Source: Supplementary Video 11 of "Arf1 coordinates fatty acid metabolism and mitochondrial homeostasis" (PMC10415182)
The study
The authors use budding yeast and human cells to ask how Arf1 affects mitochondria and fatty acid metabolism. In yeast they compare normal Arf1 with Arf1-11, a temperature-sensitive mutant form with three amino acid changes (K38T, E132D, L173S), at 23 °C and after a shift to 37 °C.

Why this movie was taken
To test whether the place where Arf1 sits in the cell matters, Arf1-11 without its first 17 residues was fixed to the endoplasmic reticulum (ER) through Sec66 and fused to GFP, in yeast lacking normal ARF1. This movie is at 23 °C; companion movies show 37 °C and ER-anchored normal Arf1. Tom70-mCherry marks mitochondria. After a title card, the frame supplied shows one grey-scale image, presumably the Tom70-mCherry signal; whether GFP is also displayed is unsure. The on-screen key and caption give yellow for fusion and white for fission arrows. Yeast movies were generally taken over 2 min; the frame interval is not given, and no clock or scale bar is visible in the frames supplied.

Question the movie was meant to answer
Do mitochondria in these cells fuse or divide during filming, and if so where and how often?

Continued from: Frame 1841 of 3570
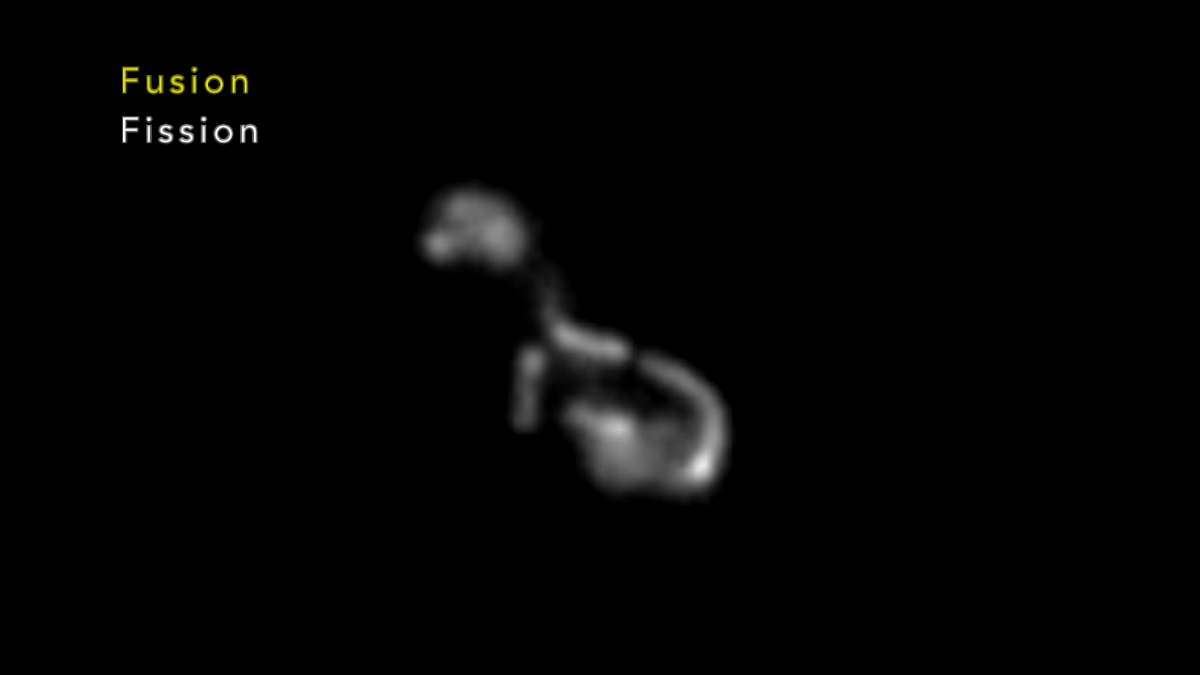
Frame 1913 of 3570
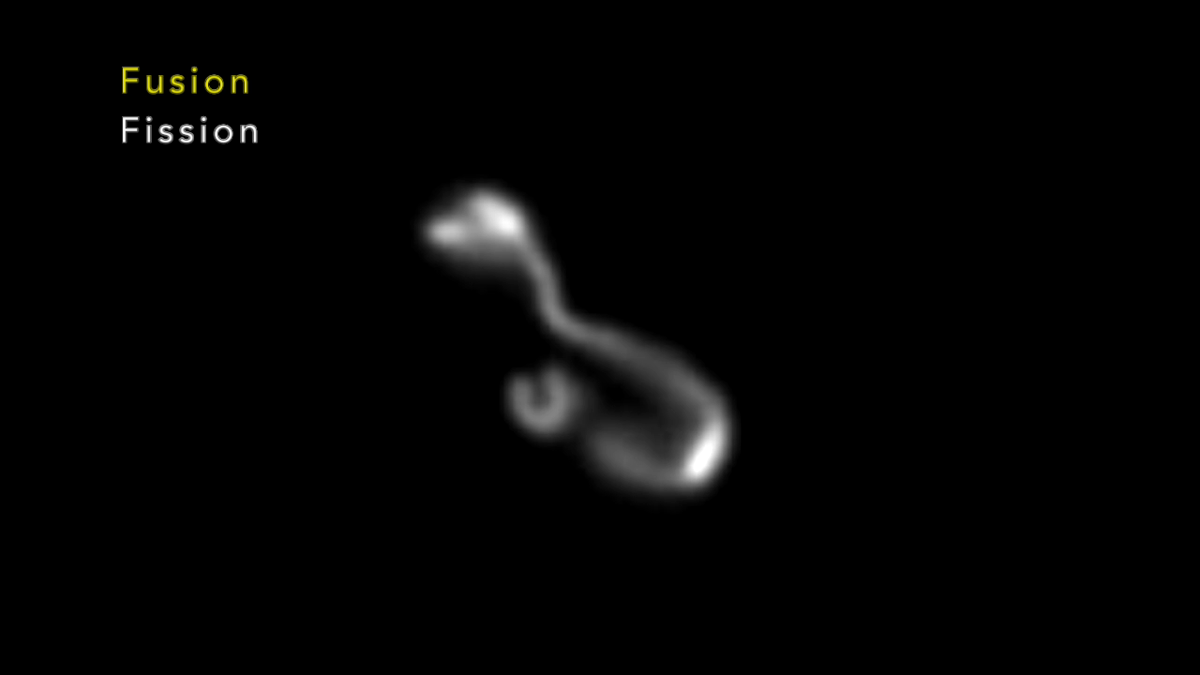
The long mitochondrial tubule stays divided, which strengthens the case for a second cut. Its two facing ends first draw apart, then drift partly back, yet never rejoin, and both remain well defined. Ends that move independently fit severed outer membrane, probably after Dnm1 constriction, better than one tubule dipping out of focus. Their motion probably reflects actin-based pulling or elastic recoil.

The rod released by the first cut also remains free: its upper end moves away from the long tubule, so their earlier closeness was not fusion. The blunt inner arm has drawn back into the arc, widening the separation at the first cut. The link to the compact mass is still faint and unresolved.

The continuous tubule and U-shaped hook then return in a single step, so the clip has almost certainly restarted and nothing has fused. This recording so far holds one marked fission, one probable unmarked fission and no fusion; the replay may show whether the authors mark the second.

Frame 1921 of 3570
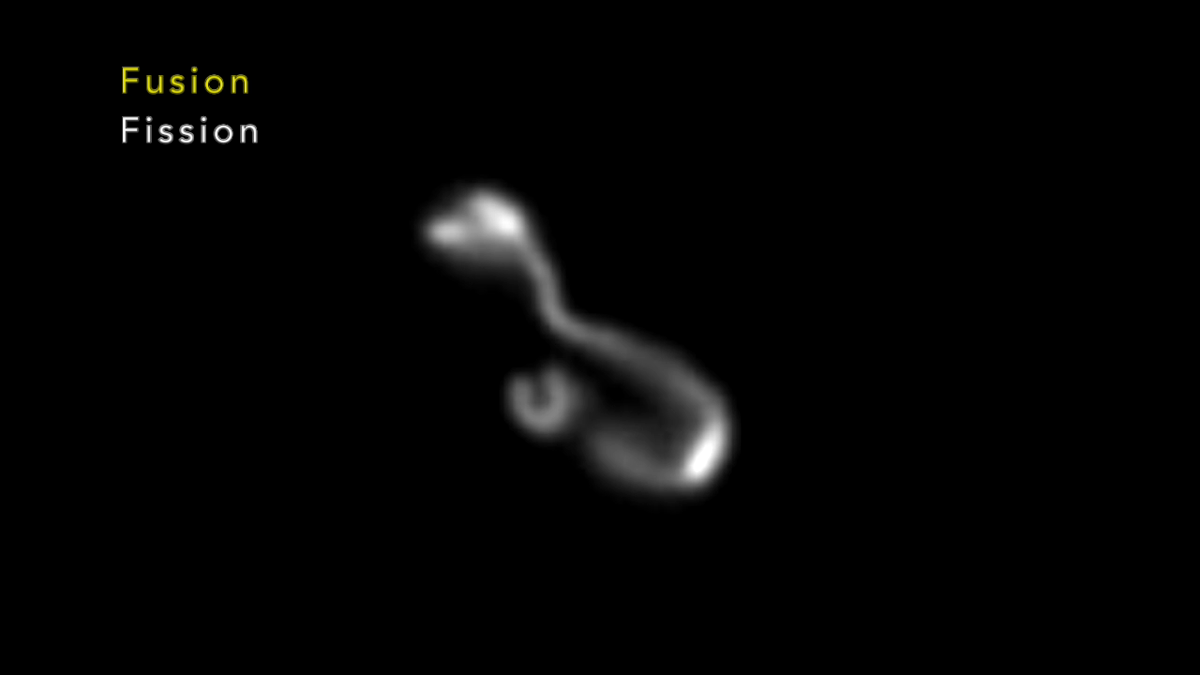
The mitochondria do not visibly change over this interval: the long tubule, its link to the compact mass and the U-shaped hook all hold the same shape. The stillness probably reflects a held or slowly played opening image of the replay, so it says nothing about how stable the network is.

It does give a clear view of the state before either break. The long tubule is unbroken along the side where the probable second cut later opens, and the hook's bend is continuous, so both gaps arise during the recording. The hook's connection to the arc is too faint to confirm here; the earlier evidence for it came from later in the clip. The tally stays at one marked and one probable unmarked fission, with no fusion.

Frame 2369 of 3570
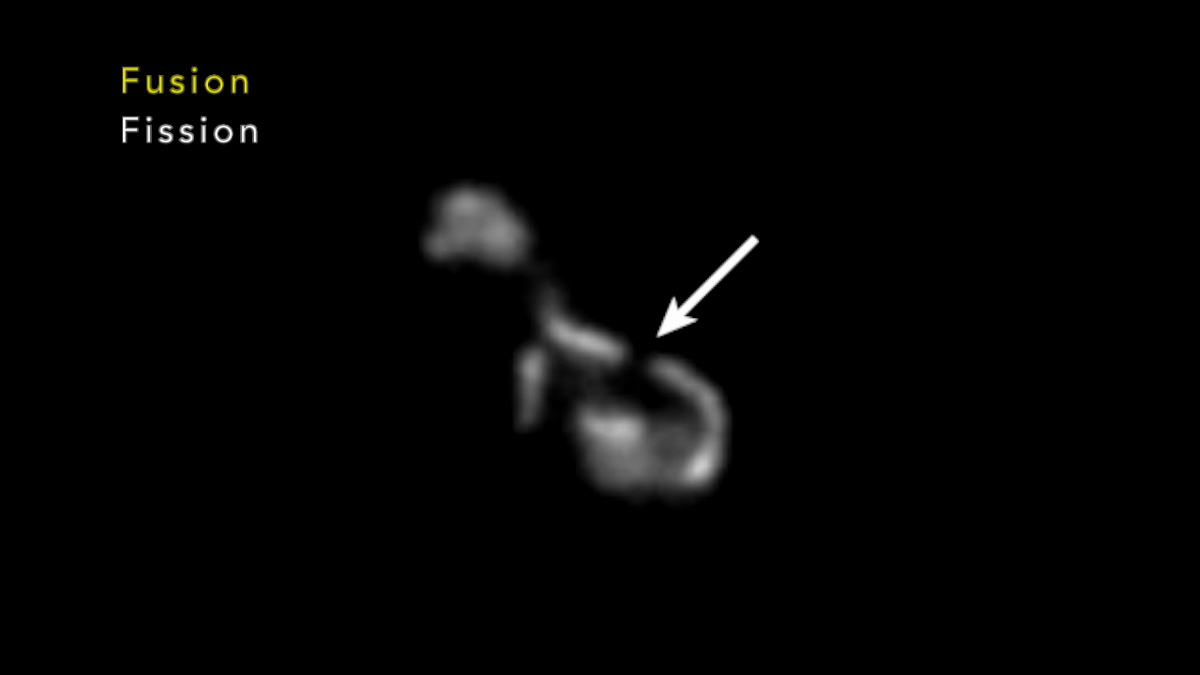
The long mitochondrial tubule divides at a site the authors now mark as fission, confirming the second cut that earlier notes called probable. The tubule stays continuous while the arrow is already in place, then shows a faint thin spot next to it. By the end two blunt tips face each other there, one on a short segment toward the compact mass, the other on the peripheral arc. Thinning followed by a clean gap, with both tips in focus, is what Dnm1 constriction would produce. Whether ER, and so the anchored Arf1-11, touches this site cannot be seen.

The hook's bend opened first, so the two cuts fall at different places and times on the same network. In between, the inner arm's tip comes up against the side of the released rod, and the rod bows toward it. They part again around the time the long tubule breaks, so any contact did not become a lasting join. The link to the compact mass fades gradually and remains ambiguous.

This is the same recording replayed, so its tally becomes two marked fissions and no lasting fusion, too few events to claim a bias toward division.

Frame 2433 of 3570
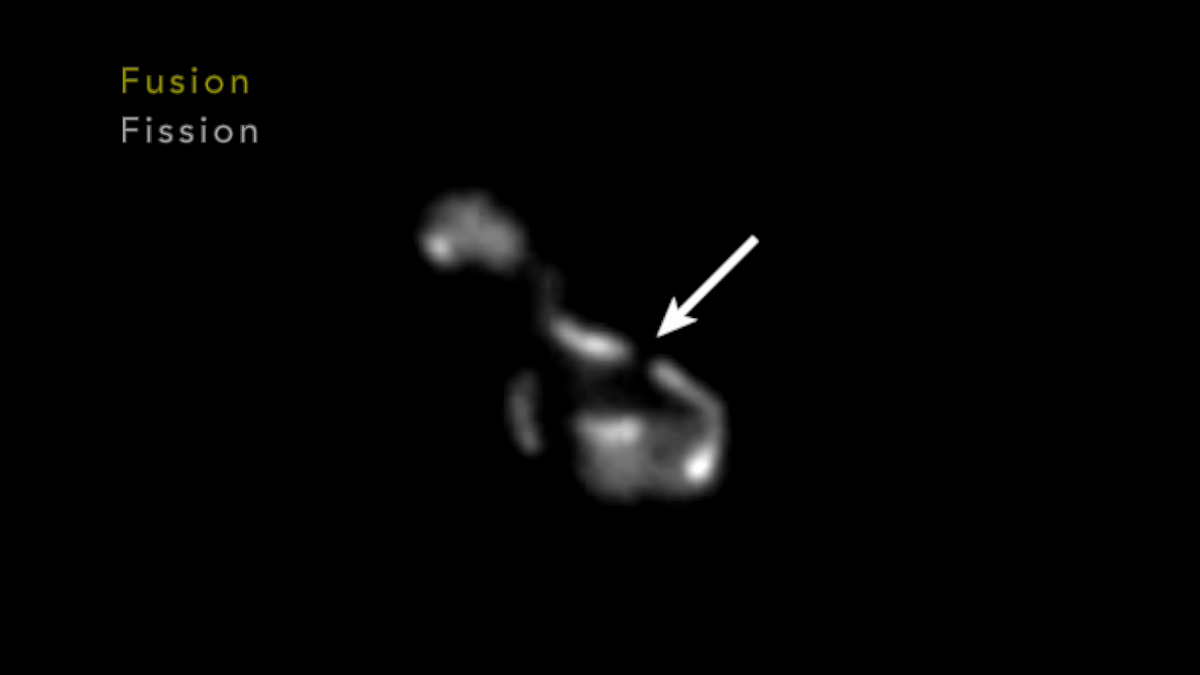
Both cuts hold as this recording closes, so these mitochondria stay divided rather than separating and promptly rejoining. At the marked site, the two tips of the long tubule keep a clear gap that widens, then narrows a little as the arc straightens, but they never touch. In yeast, fission products can refuse when their tips meet and Fzo1 engages. Here tips lying this close do not, though the time filmed after the cut is short.

The rod from the first cut drifts away from the long tubule and tilts as a unit, as a detached mitochondrion would, probably moved by actin or diffusion. Its dimming suggests that it is also leaving focus. A faint strand still reaches toward the compact mass, favouring a thin or out-of-focus tubule over a third cut.

This matches the first showing and adds no event. Across both recordings the tally is one marked fusion and three marked fissions, still too few for a rate.

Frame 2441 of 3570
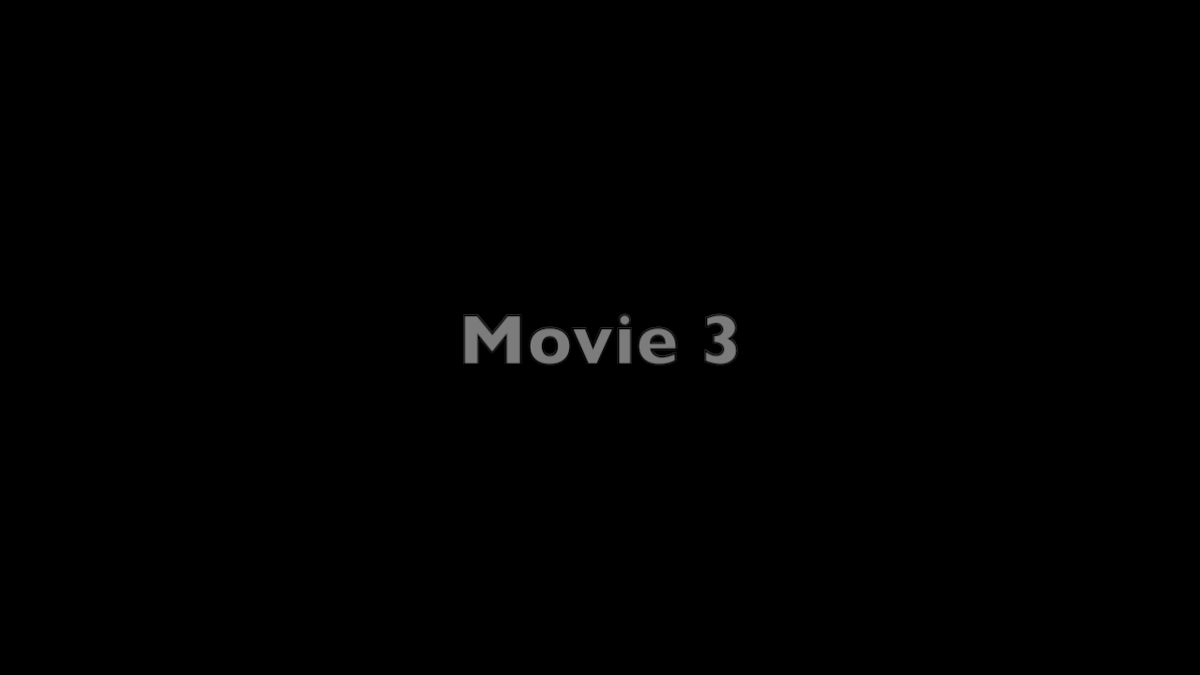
The second network leaves view with its mitochondria still divided, and a "Movie 3" card takes its place, so no new fusion or fission can be read here.

That recording ends with two marked fissions and no fusion, leaving a free rod and a long tubule parted from the peripheral arc. If cutting ran unopposed, a network like this would be expected to break into ever smaller pieces. Yet both recordings opened with long tubules, which suggests that fusion has been keeping pace over longer times in these ER-anchored Arf1-11 cells at 23 °C, even though the second clip caught none. That is an inference from network shape, not an observed rate.

A third recording, probably of other cells, can test it: another tubular start, and especially a second fusion, would support ongoing joining alongside division. Whether anchoring Arf1-11 at the ER alters either process still needs the companion movies.

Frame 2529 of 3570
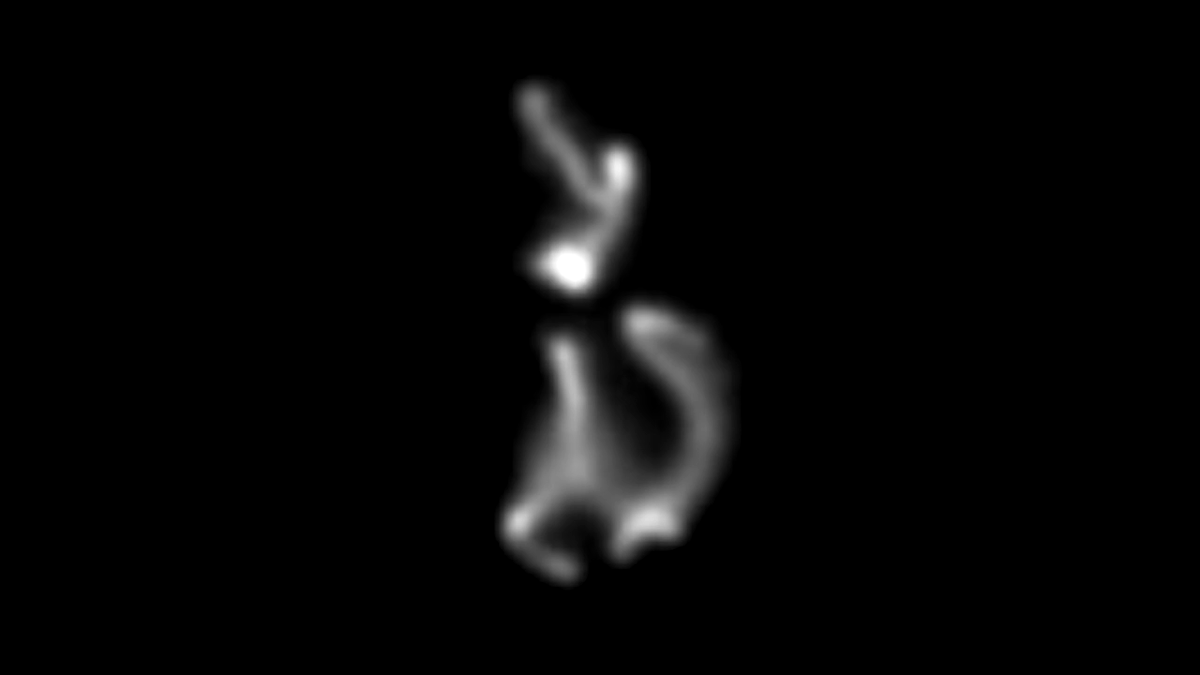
In this third recording, what are probably other ER-anchored Arf1-11 cells again hold their mitochondria as branched tubules at 23 °C. This third tubular start fits the earlier inference that fusion keeps pace with division over longer times, though network shape alone gives no rate.

The mitochondria form two groups. The smaller has a forked tubule ending in a dense mass, probably several tubules bundled or stacked in depth. The larger has a central tubule that branches toward the far pole, and a long curved arc, probably following the cortex, with a folded-back end. A faint band seems to link them, but blur prevents confirming continuity. A dark gap separates the groups; they may belong to a mother and bud or to two neighbouring cells, and no cell outline settles this.

No arrow is present, and no fusion or fission is shown yet. Two free tips facing each other at the larger group's far pole could meet and fuse, while the fork junctions and faint band could be cut.

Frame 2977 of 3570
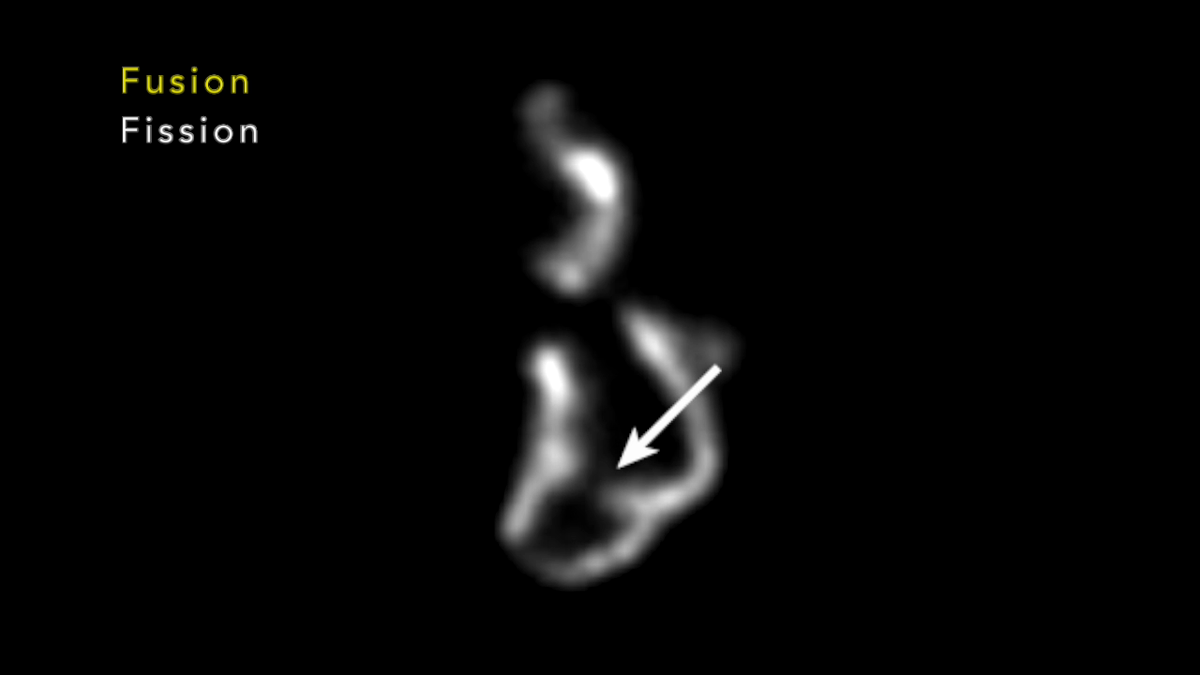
In the larger group, a mitochondrial tubule divides at the authors' fission arrow. The faint band between the central tubule and the arc proves to be a real connection: it sharpens into a bridge, dims unevenly beside the central tubule, then opens, leaving a tip on the arc's side. Other structures here stay sharp or become sharper, so defocus alone is unlikely and Dnm1 constriction is the probable cause.

Well before that bridge opens, the two facing tips at the far pole meet. The arc's tip crosses the gap and the two first form one smooth curve. Its bright end then bulges into the enclosed ring, lying partly beside the dimmer partner, before the curve smooths again. The first continuity suggests Fzo1-driven outer-membrane fusion, but no fusion arrow marks it, the bulge could mean overlapping tubules, and the partner's own link back to the central tubule is now faint.

If both are real, this network swaps one connection for another. The tally is one marked fusion, four marked fissions and one candidate fusion. The smaller group's fork settles into one curved tubule, probably by movement alone.

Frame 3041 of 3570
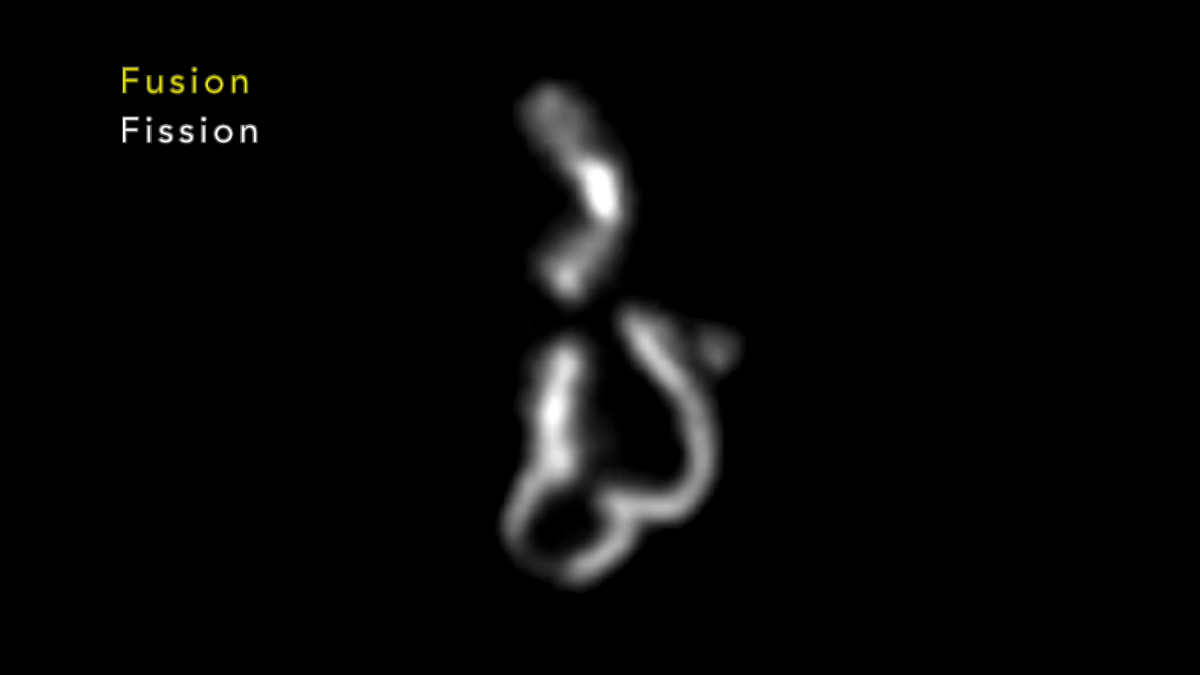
The marked cut holds: the arc keeps a short side stub, the central tubule's side stays smooth, and the gap between them does not close after the authors' arrow is withdrawn. That persistence favours completed fission over a brief dimming of the bridge.

The candidate fusion keeps a bright signal where the two tips met, but the new loop is not secure all round. The central tubule's lower limb is clear down to its bend, then the stretch between the bend and the join dims and thins, before a faint strand closes the loop again at the end. The weak part is thus mostly the limb itself, short of the meeting point. A limb tilting out of focus or being stretched would explain this without the join failing, and a new constriction could too. So could a limb that drew back from an arc it had only overlapped.

The arc's folded-back end also resolves into a spot beside it, its faint link lost. Dnm1 could have cut it, but tilting would look similar and no arrow marks it. The tally is unchanged.

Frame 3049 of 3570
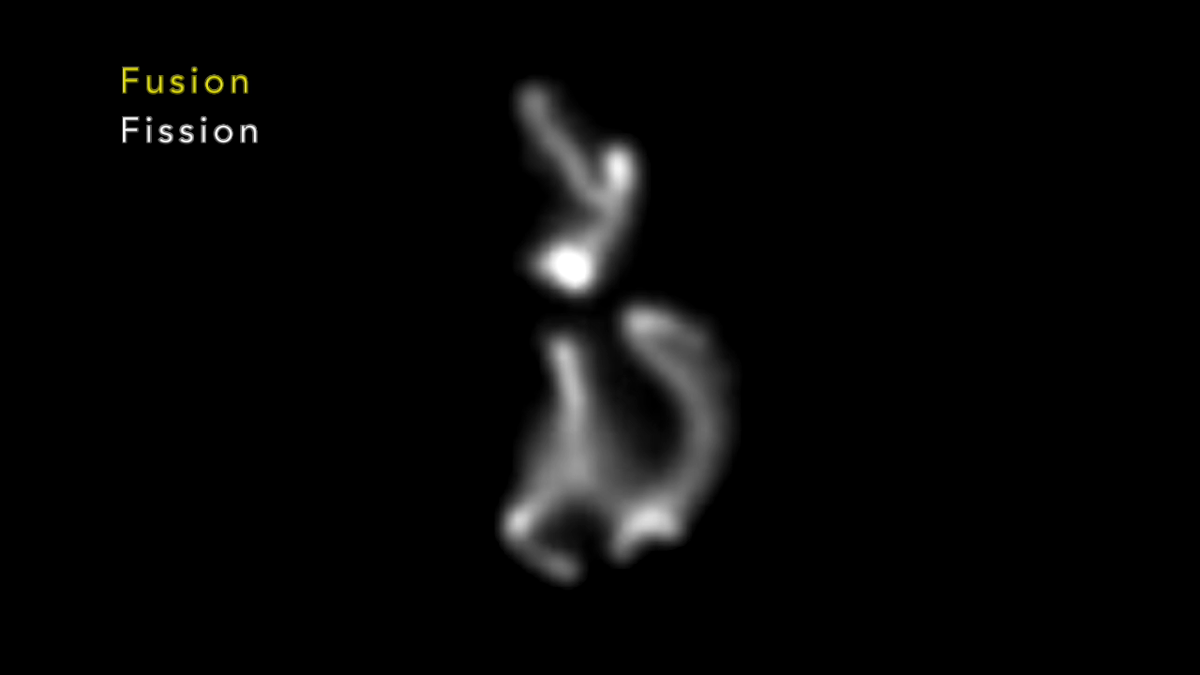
The mitochondria do not remodel here. The cut bridge, the smaller group's fork and the arc's folded-back end all return in one step, so this third recording has almost certainly restarted and nothing has fused.

The opening state sharpens both readings. A faint band again spreads from the base of the central tubule to the bend of the arc, close to where the arc's side stub remained at the end of the first showing. That stub is therefore probably the remnant of the bridge, as expected after a real cut. At the far pole, the central tubule's lower limb and the arc end as separate tips with a clear gap. By the close of the first showing, the arc's tip had reached roughly where the limb's tip begins, so the tips truly approached, but contact or overlap could explain this as well as Fzo1-driven fusion.

The tally stays at one marked fusion, four marked fissions and one candidate fusion. The replay may show whether the authors mark that candidate.

